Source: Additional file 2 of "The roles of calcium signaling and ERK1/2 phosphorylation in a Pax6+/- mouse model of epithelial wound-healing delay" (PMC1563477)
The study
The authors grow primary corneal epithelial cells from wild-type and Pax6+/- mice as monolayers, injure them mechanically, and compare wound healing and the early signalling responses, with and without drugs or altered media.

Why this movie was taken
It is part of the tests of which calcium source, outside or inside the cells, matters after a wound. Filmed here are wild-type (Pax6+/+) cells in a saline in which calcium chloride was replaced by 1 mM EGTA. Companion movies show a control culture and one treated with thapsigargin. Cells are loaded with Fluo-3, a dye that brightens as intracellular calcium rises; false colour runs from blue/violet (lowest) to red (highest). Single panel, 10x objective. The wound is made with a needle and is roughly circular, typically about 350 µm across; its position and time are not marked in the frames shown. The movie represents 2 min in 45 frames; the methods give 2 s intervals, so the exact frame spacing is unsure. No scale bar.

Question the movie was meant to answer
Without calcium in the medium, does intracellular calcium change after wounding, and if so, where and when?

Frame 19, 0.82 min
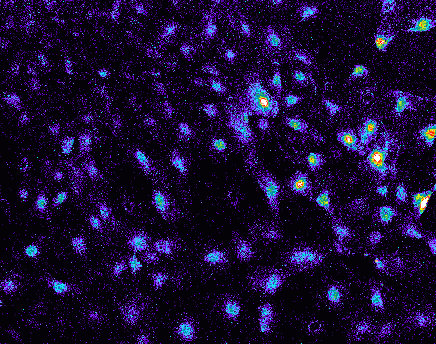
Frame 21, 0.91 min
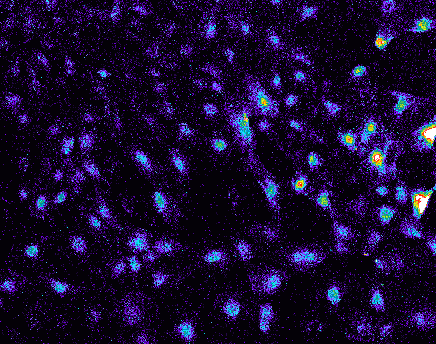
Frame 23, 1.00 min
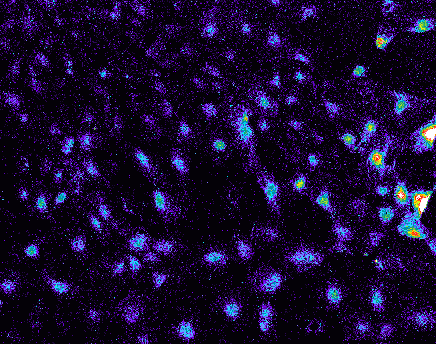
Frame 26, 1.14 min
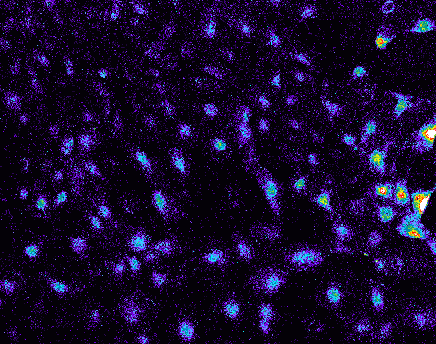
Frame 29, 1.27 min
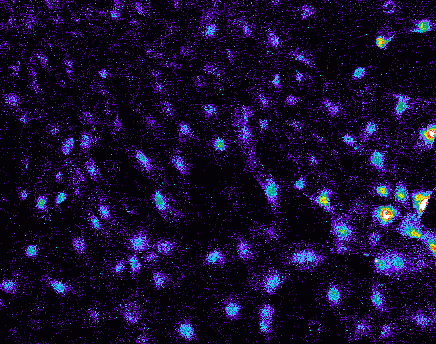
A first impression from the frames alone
A cell ignores a saturated close neighbour but fires about 30 s later with the partner at the end of its process. Seen: the upper cell of this pair lies close to the responder below the chain that saturates at 0.77-0.82 min, but does not rise then. Its process-linked lower partner is raised by 1.27 min. The upper cell then reaches near the top of the scale at 1.36-1.45 min, a clear rise rather than the slight one my notes record. Inference: physical connection may decide who fires better than proximity does, which favours transfer through the process over extracellular ATP from the nearest responder. It also sends the signal back toward the wound. One pair cannot exclude a late independent threshold crossing.

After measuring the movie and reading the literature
Linked cells fire together, not in sequence
After one wound made without calcium in the medium, a cell stayed quiet beside a strongly flashing neighbour and lit up much later together with the cell at the end of a thin strand, but the two started together, unlinked cells lit up in the same few seconds, and such ties are common between nearby cells, so the strand is not shown to carry the signal.

The claim that a process carried the signal was not supported, and the decisive tests (faster imaging, a membrane or connexin stain, cutting the strand) cannot be run here. It rests on one pair in one movie.

The event itself is real. After inverting the false colour, the upper cell holds at 96 +/- 2.4 while its neighbour, 29 pixels away, reaches the top of the scale. About 11.5 frames later it climbs to 136 with its lower partner, which triples. Silent bright cells stay flat and there is no drift. The interval is 31 s at the nominal rate, perhaps nearer 46 s if figure labels are right.

The order does not fit a relay from partner to cell. Both leave baseline at frame 27-28, which one first depending on region size. Half-rises tie; at quarter-rise the upper cell leads by about a frame. That meets the first reader's refutation test. It also counts mildly against my own reading, which does not predict the early slow climb. No front runs along the strand, whose upper foot brightens last.

The tie is ordinary. Of 18 responder pairs at similar spacing, 7 (this one included) tie within one frame. A round cell with no link to the pair, and two nuclei below it, reach half-rise just before it; the round cell too had ignored three close responders for 5-6 frames. Of two clear strand-linked pairs, one fired together; in the other, one cell fired strongly and the soma at the strand's end never exceeded 1.2 SD. In this movie a visible strand is not sufficient.

Ignoring a firing neighbour is common: 24 of 42 close pairs were skipped or late, against 20 of 147 in the control and 22 of 110 with thapsigargin, with one movie per condition and different wound positions.

The best reading, which is inference, is that both cells belong to a late step of a patchy wave, each crossing threshold to a common signal. Against a simple radial signal, distance from the wound mark only weakly predicts onset (rho 0.31, p 0.10). The paper reports the weak, slow wave and, in normal medium, its block by suramin, but gives row averages, and its panels stop before this event. Nanotube relay elsewhere shows a delayed recipient, a rise in the tube and silent unlinked cells, absent here. In corneal cells, gap-junction block left neighbour correlation unchanged; another study found neither gap-junction inhibition nor apyrase reduced the wave, so ATP is not established either. Apparent volleys gave mixed statistics. Coupling faster than one frame remains open.

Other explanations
1. Transfer L -> U through the strand or gap junctions, as proposed (about 10%). For: visible strand, matching peak and decay. Against: simultaneous start, U ahead at quarter-rise, no front along the strand, unlinked cells fire too, ties equally common among other near pairs. Transfer faster than one frame is not excluded.
2. Transfer U -> L (about 10%). For: U leads at quarter-rise at all five region sizes. Against: half-rises tie; U's rise is smaller and slower; strand foot lags both.
3. U and L coupled as one unit, driven from outside (about 15%). Fits simultaneity and, unlike threshold crossing alone, a shared delay after A; but 7 of 18 comparable pairs also tie. Needs a membrane stain.
4. Bleed-through, focus or gain change (about 3%). Against: non-responders flat, no drift, U brightens at its own soma.

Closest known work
Nearest: PMC6481807 (opened by passages). Human corneal epithelial cells; scores neighbours firing within 30 s as correlated, finds synchronous neighbours; a gap-junction inhibitor left event probability unchanged and pannexin/ATP is proposed. Same: cell-by-cell timing in wounded corneal epithelium. Differs: sustained later events, in calcium. Left as new: only one worked example, in Ca-free medium, of a close neighbour skipped and later firing with others.
PMC1563477 (source, passages and figures): same movie; weak Ca-free wave, row averages only.
PMC3310865 (opened by passages): retinal pigment epithelial cells linked by nanotubes; linked cell follows after 13.5 s, the tube rises in between, unlinked neighbours stay quiet. The positive case for the claim; that pattern is not seen here.
PMC11023258 (opened by passages): laser-induced waves in mouse and human corneal epithelium; neither gap-junction inhibitor nor apyrase reduced them. Differs: single-cell laser injury.
PMC5640625 (opened by passages): astrocytes; slow distal wave by extracellular ATP persists without external calcium.
PMC7029045 (opened by passages): keratocytes; ATP and/or gap junctions, species-dependent.
PMC9117764 (opened by passages): a silent corneal cell later recruited by an active neighbour; minutes-long scale.
PMC5553643 (abstract only): microglial wave with or without external calcium.

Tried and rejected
Artefact by drift, defocus, gain or saturation: rejected for frames 6-34. Front along the U-L strand: none in the kymograph. L before U: not found at five region sizes. U-L tie as special: rejected, 7 of 18 pairs at that spacing tie. Strand as sufficient: 1 of 2 pairs. Direction toward the wound: simultaneous starts give none; U is 157 px and L 178 px from the starred point. Volleys: inconclusive. Automated early onsets at the upper-right edge reflect displacement and were left out of the wave counts. Cannot be run on these data: faster sampling, membrane or connexin stain, cutting the strand, gap-junction block, flow.

